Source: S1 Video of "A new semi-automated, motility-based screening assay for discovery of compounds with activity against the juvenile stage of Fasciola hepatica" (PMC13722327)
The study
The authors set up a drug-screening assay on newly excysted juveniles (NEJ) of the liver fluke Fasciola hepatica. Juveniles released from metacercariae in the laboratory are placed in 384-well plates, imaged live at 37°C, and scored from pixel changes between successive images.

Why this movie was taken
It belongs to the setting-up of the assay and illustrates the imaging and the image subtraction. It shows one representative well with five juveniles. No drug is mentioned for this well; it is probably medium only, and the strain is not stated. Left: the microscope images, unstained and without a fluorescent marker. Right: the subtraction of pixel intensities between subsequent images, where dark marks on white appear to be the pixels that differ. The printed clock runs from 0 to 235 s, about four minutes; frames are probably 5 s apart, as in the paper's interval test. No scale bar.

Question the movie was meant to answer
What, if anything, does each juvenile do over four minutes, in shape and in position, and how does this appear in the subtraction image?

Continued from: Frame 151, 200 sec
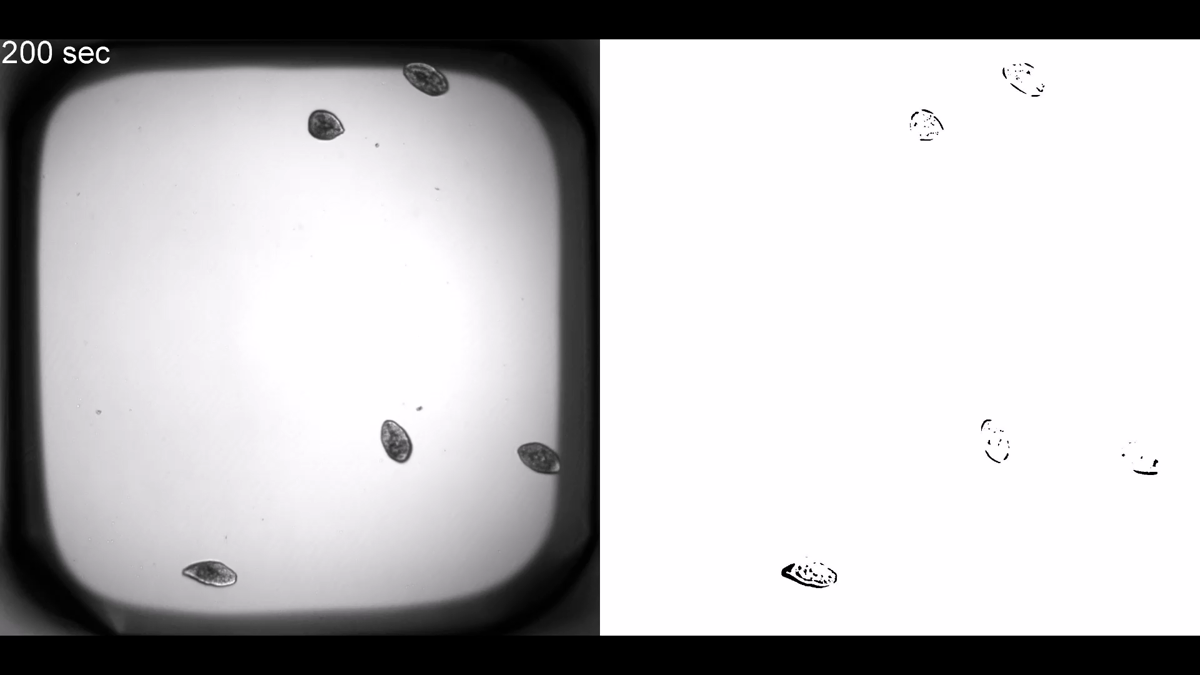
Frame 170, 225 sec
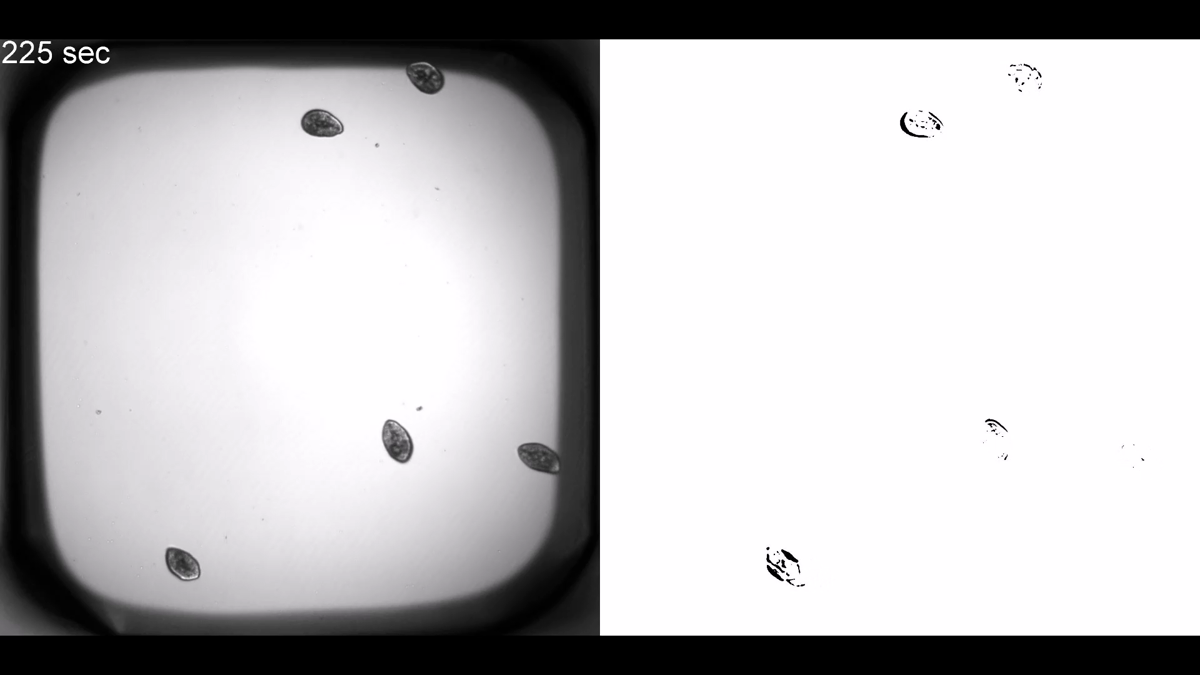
The lower-wall juvenile completes another stride and turns away from the wall, while the other four reshape without clear travel. It becomes bulb and stalk at 205 s; the bulb advances by 210 s, then slows. At 220 s it pushes out a new front knob as the stalk swells into a second bulb, suggesting that a new ring of circular contraction tightens near the front and squeezes tissue and fluid both ways past its waist. By 225 s it is a compact oval, having gained about 0.7 body lengths. The filling waist leaves solid flank patches, while the shortened rear leaves little.

The lower mid-well oval shows its clearest contraction so far, shortening by about 15% at 205 s with dense interior speckles and lengthening again by 220 s. Its longitudinal muscle therefore works, but the stroke is small beside that of the lower-wall crawler, which shortens by about 30% between 220 and 225 s. A stroke that small may simply not make a stride, or the ends may lack coordinated grip.

The upper mid-well worm alternates between elongated and compact shapes almost in place. The upper-wall worm shortens by 215 s and stays compact. The right-wall worm leaves no clear mark at 220 s and a few specks at 225 s, consistent with another pause.

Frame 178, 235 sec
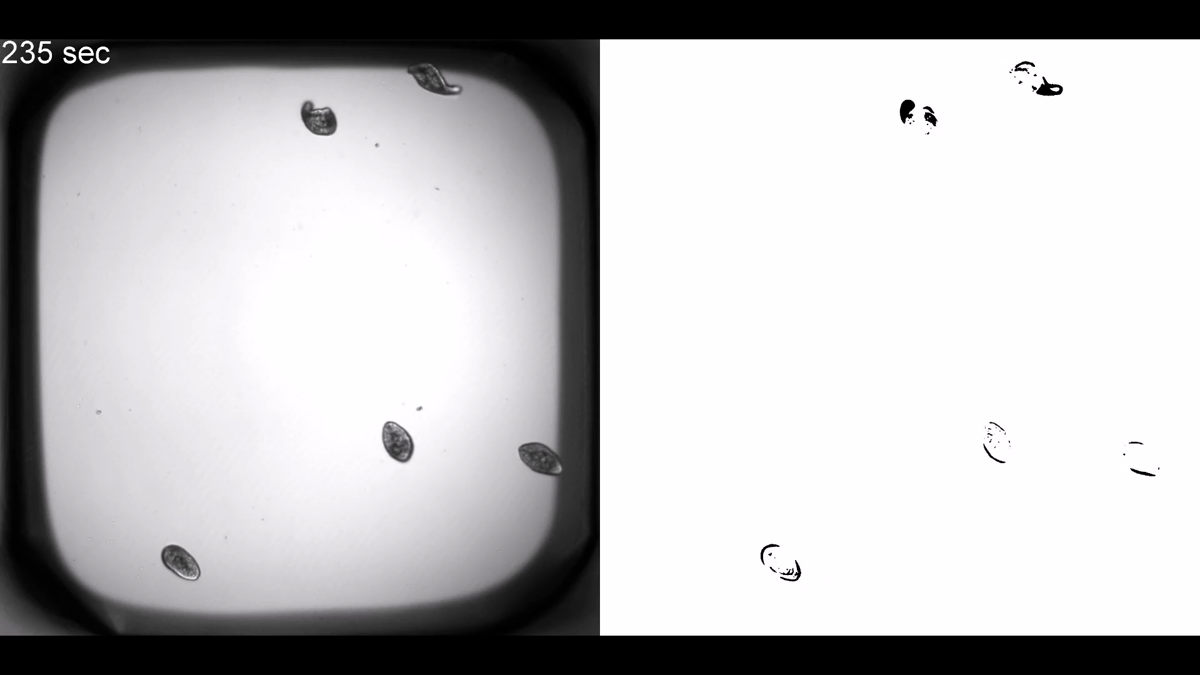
The two upper juveniles end the recording by pushing out large extensions, showing that their recent lack of travel reflected pauses or unproductive effort rather than lost muscle function. The upper-wall worm rounds up by 230 s and protrudes a small nub away from the wall; by 235 s it has a thin process bent along the wall. Local circular contraction probably squeezes the process out, and one-sided longitudinal contraction bends it. The upper mid-well worm shortens by 230 s, then at 235 s pushes a narrow, knobbed front out to one side, much as it did at 170 s. This may be probing or a turn, since the body barely advances, yet both extensions leave solid patches.

The lower-wall worm gathers into a rounder body at 230 s and lengthens slightly by 235 s, with little travel. The lower mid-well oval keeps making weak changes in place. The right-wall oval leaves only a speck at 230 s, then thin flank arcs at 235 s, ending another quiet spell. All five juveniles have therefore moved, but most pixel change accompanies reshaping, whether or not it produces travel.

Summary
Newly excysted *Fasciola hepatica* juveniles move by muscle acting on fluid-filled tissue: circular contraction probably thins and extends the body, while longitudinal contraction shortens it. Crawling also needs grip, probably from suckers, whose contact with the plate is not resolved here.

Three juveniles crawl. The lower-wall worm repeats bulb-and-stalk strides, is fastest around 105–140 s, turns away from the wall and ends roughly five compact body lengths from its start. The upper-wall worm travels nearly three body lengths, mostly before 135 s, then mainly reshapes. The upper mid-well worm strides by 35 s, makes no further net progress until 165 s, then resumes by 170–185 s, ending about two and a half body lengths away.

The other two stay near their starting points but turn. The lower mid-well juvenile contracts and lengthens, most clearly at 205–220 s, without clear travel, and its long axis swings by about 15°, mainly at 110 s. The right-wall juvenile alternates weak contractions with silent spells, yet over four minutes it pivots by roughly 25–30° and its free end shifts about a quarter body length toward the wall, too slowly to show in any single interval.

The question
The movie answers this clearly for these five juveniles: all change shape, three travel far, one creeps and pivots against the wall, and one stays in place while turning slightly. The frames at 0, 70, 170 and 235 s show the net positions; 170 and 185 s show resumed crawling.

In the subtraction, newly covered ground becomes solid patches, whereas weak contractions leave thin arcs and specks. The image scores darkening only: tissue that darkens strongly from one image to the next is almost always marked, and ground that brightens as a worm leaves it is not. Retracting rears and fronts are therefore missed. Averaged over the recording, the three crawlers leave roughly two to six times as many marked pixels as the two quiet worms, so the signal does separate active from quiet animals. It does not measure travel within one worm's strokes: at 170 s the lower-wall worm marks both ends, and at 235 s a sideways reach by the upper mid-well worm gives strong patches with little advance. One well cannot establish typical activity or drug sensitivity.

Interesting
1. Crawlers sometimes extend backward as well as forward (upper-wall worm at 45 and 80 s, lower-wall worm at 95 and 170 s). Weak rear grip could waste part of a stride, and the lower-wall worm is fastest when its rear slips least. The extension is clear; the cause is a guess. Higher-magnification side views of sucker contact, on surfaces of different adhesiveness, would test it.

2. Juveniles in one well differ, and the upper mid-well worm moves between travel and flexing in place. This could reflect switching neural states rather than fixed differences in vigour. I am confident of the behaviour, not the cause. In other work serotonin is considered the main excitatory transmitter of flatworms, while acetylcholine inhibits *Fasciola* muscle (PMC6114109). Hours-long tracking of individuals, then serotonin for quiet worms and acetylcholine for crawling ones, would test whether each can be switched.

3. The lower mid-well worm shortens by about 15% at 205 s without travelling, far less than crawlers shorten in a stride. Its strokes may simply be too small to make a stride; uncoordinated grip, physical trapping or injury are also possible. Confidence in the mechanism is low. Moving the worm to fresh substrate, imaging its suckers and staining for viability would separate these.

